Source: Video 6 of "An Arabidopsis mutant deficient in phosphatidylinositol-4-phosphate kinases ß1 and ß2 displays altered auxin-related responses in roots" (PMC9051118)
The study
The authors compare roots of wild-type Arabidopsis thaliana seedlings with those of the pi4kß1ß2 double mutant, which lacks two phosphatidylinositol 4-kinases (PI4Kß1 and PI4Kß2), looking at growth, auxin, the actin cytoskeleton and traffic inside cells.

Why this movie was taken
It is the mutant half of a pair on root hair cells; a separate movie shows the wild type. The plant is pi4kß1ß2 (label in the frame) expressing PIN2::PIN2-GFP, a green-tagged auxin efflux carrier. Green shows PIN2-GFP, including fluorescent structures inside the cell; grey is the brightfield image, used to view the cytoplasm. Both channels are overlaid in one panel. No drug treatment is mentioned. Each frame is a maximum intensity projection of a confocal z-stack (19 slices) through a root hair; there are 20 time points. The time interval is not stated and no clock is printed. The field is about 106 µm wide; scale bar 10 µm.

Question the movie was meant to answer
How do the cytoplasm and the PIN2-GFP-marked structures move inside a root hair cell of this mutant?

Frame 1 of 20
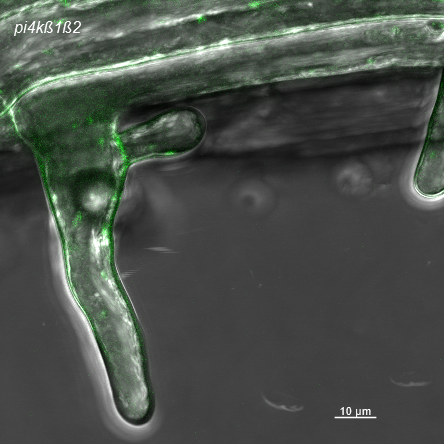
This is a root-hair cell (trichoblast) of the pi4kß1ß2 mutant, whose hair is a tubular outgrowth from the epidermis. In growing hairs of other plants, myosins haul organelles along actin cables, cytoplasm streams around the central vacuole, and secretory vesicles from the trans-Golgi network fuse at the apex to add membrane and wall. PI4Kß1 and PI4Kß2 make PI4P at that network and act redundantly [PMC8277843]; PI4Kß1 is an effector of RabA4b, so their loss could disturb vesicle sorting and, indirectly, actin-based movement. PIN2-GFP reports both plasma membrane carrier and carrier in transit through endosomal or trans-Golgi compartments.

At the start, PIN2-GFP outlines the cell edges, most weakly round the apex, and marks scattered internal bodies in the broad base, in the neck and inside the shank. Granular cytoplasm forms strands down one side of the hair and reaches the rounded tip; the smoother region beside them is probably vacuole. The hair is bent and wide-based, with a short lobe at its neck. Misshapen hairs are known in this mutant, so the lobe may be a branch, but the PIN2-GFP-rich boundary at the junction means it could instead be a neighbouring hair overlapping in projection. The round refractile body in the neck might be the nucleus, though no marker confirms it. One frame cannot show whether anything is streaming or growing.

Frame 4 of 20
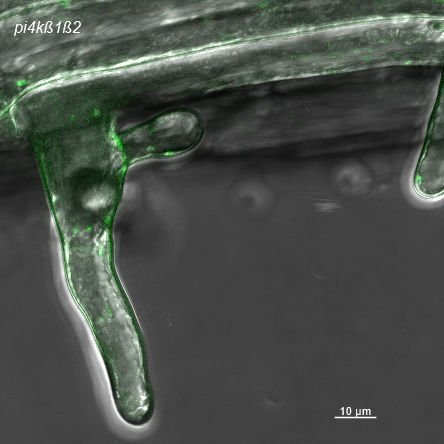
The hair cell's cytoplasm is moving while its shape holds. Refractile granules and strands along one flank have a new arrangement in every frame, and a bright, curved cytoplasmic strand now lies just behind the apex, so material reaches the tip. Myosin hauling organelles along actin probably drives this, so transport persists without these two kinases, though speed cannot be judged without a time interval.

PIN2-GFP bodies below the refractile body in the neck are replaced by differently placed puncta from frame to frame. By contrast, two bodies inside the shank hold position to within about 2 µm through frame 3; by frame 4 the upper one has left and two lie close together at the lower site. They are probably endosomes or trans-Golgi compartments, which in other root hairs alternate stationary phases with slow or rapid movement [PMC4180857]. Signal at the lobe's boundary and a spot on its lower edge stay within about 1.5 µm, suggesting membrane-bound or tethered carrier.

The refractile body flattens slightly but stays in the neck. The apical PIN2-GFP rim strengthens by about a third while the neck's fades slightly, which fits a small focus change better than carrier delivery. The apex has not measurably advanced, and coarse strands reaching so close to it would fit a slow or arrested hair, though the interval may simply be short.

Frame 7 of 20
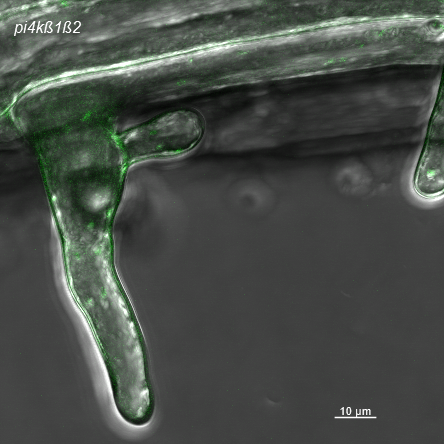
The mutant hair keeps its cytoplasm moving, but not all compartments travel alike. In the main shank, the granular strand is remodelled into a coarser, beaded band and the curved strand behind the apex is gone. One shank PIN2-GFP punctum creeps about 4.5 µm towards the base between frames 4 and 7, while a second, if it is the same one, jumps more than 6 µm between frames 5 and 6. From frame 6 to 7 three shank puncta shift by only 1.5–2 µm each. This fits cargo switching between fast actin-based runs and slower phases.

Other bodies barely move: puncta beside and below the refractile body linger nearby, and one in the base shifts early and then stays. They may be held in quiet cytoplasm or tethered to cortical actin or ER.

In the lobe, two internal PIN2-GFP bodies persist throughout, the lower creeping about 2 µm toward the lobe's tip. The lower-edge spot creeps similarly; it is probably a slowly moving cortical compartment. No body is seen crossing the PIN2-GFP boundary, which weakly favours a separate, overlapping hair.

In the neighbouring hair, a PIN2-GFP body moves from flank to interior near the tip. Neither tip advances measurably.

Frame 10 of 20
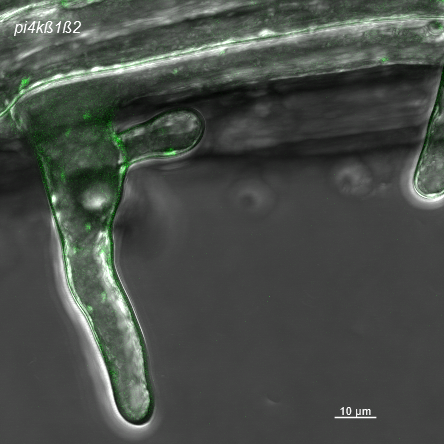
The mutant hair keeps redistributing its cytoplasm without lengthening. The beaded band fills into a broader strand in the upper shank, while the coarse granules at the apex give way to finer-grained cytoplasm. Vesicle-rich cytoplasm often fills growing tips, but with no advance here this is probably streaming rather than renewed growth. Refractile swellings also appear along the junction between epidermal cells, probably organelles passing through thin cortical cytoplasm.

PIN2-GFP compartments again show two behaviours. The punctum beside the refractile body disappears after frame 8, so carriage away, dispersal or fusion are all possible. The neighbouring hair's tip body is lost after moving towards the part of that hair outside the field, so it may simply have left view. By contrast, a shank punctum settles against one flank in frame 8 and stays within 1 µm, a second inside the shank stays within about 2 µm, and the body below the refractile body remains nearby. One in the base wanders about 3 µm and returns, suggesting confinement rather than directed transport.

In the lobe, the edge signal lies farther back in frames 8 and 10 and stretches towards the tip in between, so its earlier creep was not sustained; the lower internal body is no longer distinct and may have joined it.

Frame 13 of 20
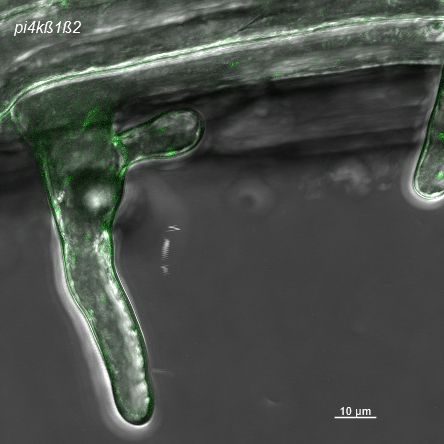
The mutant hair keeps streaming without measurable tip advance. Coarse, refractile cytoplasm briefly lines both flanks of the apex in frame 12, then becomes a single beaded strand along one flank in frame 13, so actin-guided traffic into the apex persists. A curved strand beside the lobe's boundary also appears only in frame 12. The swellings along the epidermal junction flatten out, supporting passing organelles.

In the base, earlier PIN2-GFP puncta give way to a broken streak about 6 µm long. This could be a tubular or clustered compartment, but projection of sequential slices can also smear one body moving during acquisition; if so, it marks a directed run and weakens my suggestion that base compartments are confined.

The lobe's edge body hardly moves, consistent with cortical tethering. Below the refractile body, the punctum is lost in frame 12 and one reappears roughly 2–3 µm farther down, identity uncertain. Two PIN2-GFP bodies enter view in the neighbouring hair.

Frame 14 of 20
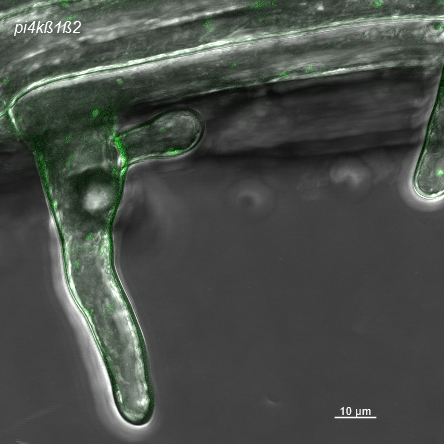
The mutant hair keeps reorganising its cytoplasm at constant length. The beaded strand along one flank of the shank breaks into thinner, patchier strands, and refractile material again lines both sides of the apex. The switch seen in frames 12 and 13 therefore partly reverses, as expected if streaming is rerouted along changing actin tracks, though actin is not labelled. Fine strands also cross the neck beside the lobe's boundary, probably cytoplasm spanning the vacuole.

In the base, the PIN2-GFP streak is replaced by a compact body within its former extent. This fits either a moving compartment that paused or a loose cluster that gathered; a stable tubule now seems less likely. Puncta below the refractile body, on one shank flank and inside the lobe hardly move, and the lobe's edge body shifts by about 1 µm, supporting tethering. By contrast, the punctum inside the shank, steady for several frames, is now nearly 3 µm farther down, so a held compartment a few micrometres from a tethered one can be released.

PIN2-GFP looks about a fifth stronger at the lobe's boundary, but the epidermal edges also sharpen, so a small focus change could explain this rather than carrier delivery. The neighbouring hair retains one of its two distinct bodies.

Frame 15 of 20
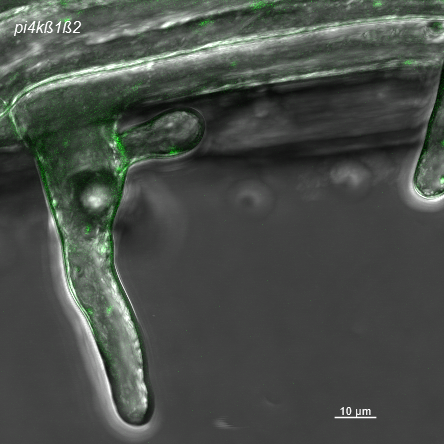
The mutant hair reroutes its cytoplasm again without lengthening, but its apex is now less well imaged. PIN2-GFP round the apex falls to about half in this single step and by about a quarter in the lower shank, while neck and base keep theirs and the apical outline blurs. The tip has probably tilted out of the imaged depth, so this is not evidence of carrier leaving the apical membrane. Refractile material is lost from one flank of the apex, perhaps for the same reason; along the other flank it forms a continuous beaded strand, as in frame 13.

Beside the lobe's boundary, the fine strands of frame 14 are replaced by a row of refractile beads, probably organelles moving along the cortex. They line up on the main hair's side without visibly crossing, again weakly favouring a separate, overlapping hair.

The compact PIN2-GFP body in the base is gone, so its pause was brief. A faint streak appears about 11 µm away, deeper in the epidermal region, but a nearer punctum also vanished and could be its source.

Elsewhere, movement is small: the punctum below the refractile body shifts about 2 µm towards it, while the two shank puncta and the lobe's edge body hold position, still consistent with tethering. The lobe's internal body is no longer distinct. In the neighbouring hair, the tip body moves about 2 µm towards the apex.

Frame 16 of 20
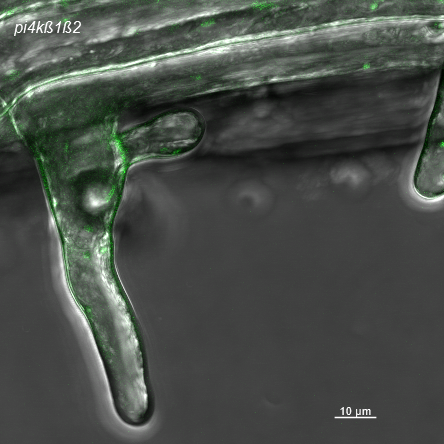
The mutant hair sends a PIN2-GFP compartment through the neck while its cytoplasm keeps streaming at constant length. A curved streak about 4 µm long now follows the edge of the refractile body on the lobe-facing side, where frame 15 showed no distinct punctum. It could be an elongated or clustered compartment, but one body moving between slices would also smear into an arc. Either way, its curve suggests a route through thin cytoplasm around the body, probably along actin. The punctum just below stays put, so mobile and held compartments lie within a few micrometres of each other.

The refractile beads beside the lobe's boundary give way to a continuous patch, and the shank's strand broadens inward, so cytoplasm is again redistributed. Inside the lobe, a beaded strand forms near the lower edge, showing that its cytoplasm streams too. A second PIN2-GFP body sits there beside the persistent edge body, perhaps the internal one reappearing.

The epidermal streak of frame 15 and the neighbouring hair's tip body are gone.

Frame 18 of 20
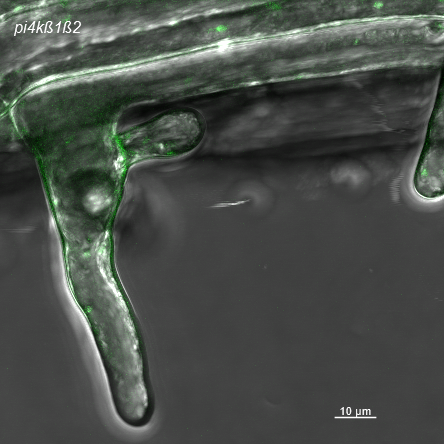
The mutant hair keeps streaming without lengthening, and its PIN2-GFP compartments again move at different rates. The curved streak beside the refractile body is gone by frame 17, so it was passing or short-lived, as a directed run predicts. The punctum below that body holds in frame 17, then is lost or reappears faintly about 2–3 µm down the shank in frame 18, so any tethering there seems temporary. The flank punctum stays put. The lobe's two edge bodies become one, through fusion, overlap or departure of one.

In the neighbouring hair, a PIN2-GFP body appears progressively nearer the tip, about 2 µm and then 6 µm along if it is the same one. A body in the deeper epidermis shifts only about 3 µm.

The shank's strand becomes strongly beaded, then thins along its flank, while organelles probably gather beside the lobe's boundary and in a swelling on the epidermal junction. Cargo apparently stalls locally while bulk streaming continues.

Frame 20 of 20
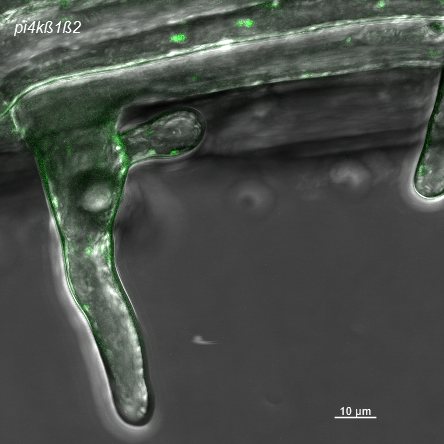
The mutant hair ends the movie still streaming at constant length. Refractile beads line the flank up to the apex, while coarse cytoplasm collects just below the neck. Beside the lobe's boundary, the gathered organelles extend into a column in frame 19, then thin to one bright bead and patches, so this pile-up was temporary and probably dispersed back into the stream.

In the lobe, several PIN2-GFP puncta appear between the boundary and the edge body in frame 19. By frame 20 one remains on a refractile swelling at the lower edge, and the edge body is unchanged. Mobile compartments therefore come and go near a probably tethered one, without being seen to pass it, and again none visibly crosses the boundary.

The faint upper-shank punctum brightens and shifts by only about 1 µm, and the flank punctum holds. A deeper epidermal body moves about 5 µm then slows, while another appears some 16 µm away.

PI4Kß1 and PI4Kß2 are thus dispensable for streaming and intermittent compartment movement here, but slowing relative to wild type cannot be judged.

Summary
This pi4kß1ß2 root-hair cell keeps its cytoplasm circulating throughout the movie without measurably lengthening. Times are frame numbers, because no interval is given. In other root hairs, myosins pull organelles along actin, and the surrounding cytoplasm follows. That is probably the motor here, though neither is labelled.

Refractile strands run beside a probable vacuole and are rearranged repeatedly: one flank strand in frame 1, a beaded band in frame 7, material on both sides of the apex in frame 14, a broad single strand in frame 16 and flank beads in frame 20. The refractile body in the neck stays there.

PIN2-GFP persists at the edges of the base, neck and upper shank and at the lobe's boundary. At the apex it halves abruptly between frames 14 and 15, most likely because the tip left the imaged depth. Internally, some compartments appear, vanish or form streaks (base, frame 13; neck, frame 16), while others linger at the shank's flank and the lobe's lower edge. This suggests carrier-containing endosomes or trans-Golgi compartments alternating between transport and retention. Cytoplasm in the lobe also rearranges, as frames 16 and 20 show.

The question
The movie answers this partly. Cytoplasm clearly redistributes along the shank and into the apex, seen by comparing frames 1, 7, 14, 16 and 20. PIN2-GFP structures move unevenly. One shank punctum creeps about 4.5 µm towards the base over frames 4 to 7, and a streak appears beside the refractile body only in frame 16. The lobe's edge body instead stays within about 3 µm, and the shank's flank punctum stays within about 2 µm from frame 8 to frame 20.

Several slow bodies can be linked between frames, but fast ones cannot, and projection removes depth. In the matched wild-type movie, the cytoplasm rearranges about as much from frame to frame, and a PIN2-GFP body near the hair's base lingers within about 2 µm for nine frames. No gross loss of movement is therefore apparent in the mutant. With one hair each and no stated interval, speeds and moderate slowing cannot be judged.

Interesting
First, the flank punctum holds for thirteen frames and a lobe-edge body persists while nearby cytoplasm rearranges. They may be compartments tethered to cortical actin or ER. Since a wild-type body lingers too, retention need not come from losing the kinases. I am fairly sure of the flank punctum, less sure that the lobe's is a single compartment. Faster imaging with trans-Golgi, endosome and ER markers, plus latrunculin B, would test this.

Second, PIN2-GFP stays enriched at the lobe's boundary, and no body visibly crosses it. This weakly favours an overlapping neighbouring hair over a branch, since two membranes would add their signal. Confidence is low. Unprojected slices with a membrane dye, or photoactivating a cytosolic marker on one side, would decide.

Third, streaming reaches the apex without measurable tip advance. The hair may be mature or arrested, with bulk transport separated from secretion, or the movie may be too short. The wild-type hair does not lengthen either, so this is not evidence of a mutant growth defect. I am confident about the constant length but not the cause. RabA4b leaves the tip of mature hairs [PMC4180857], so longer timed imaging with RabA4b, calcium and actin reporters, in both genotypes at matched hair stages, would distinguish these.

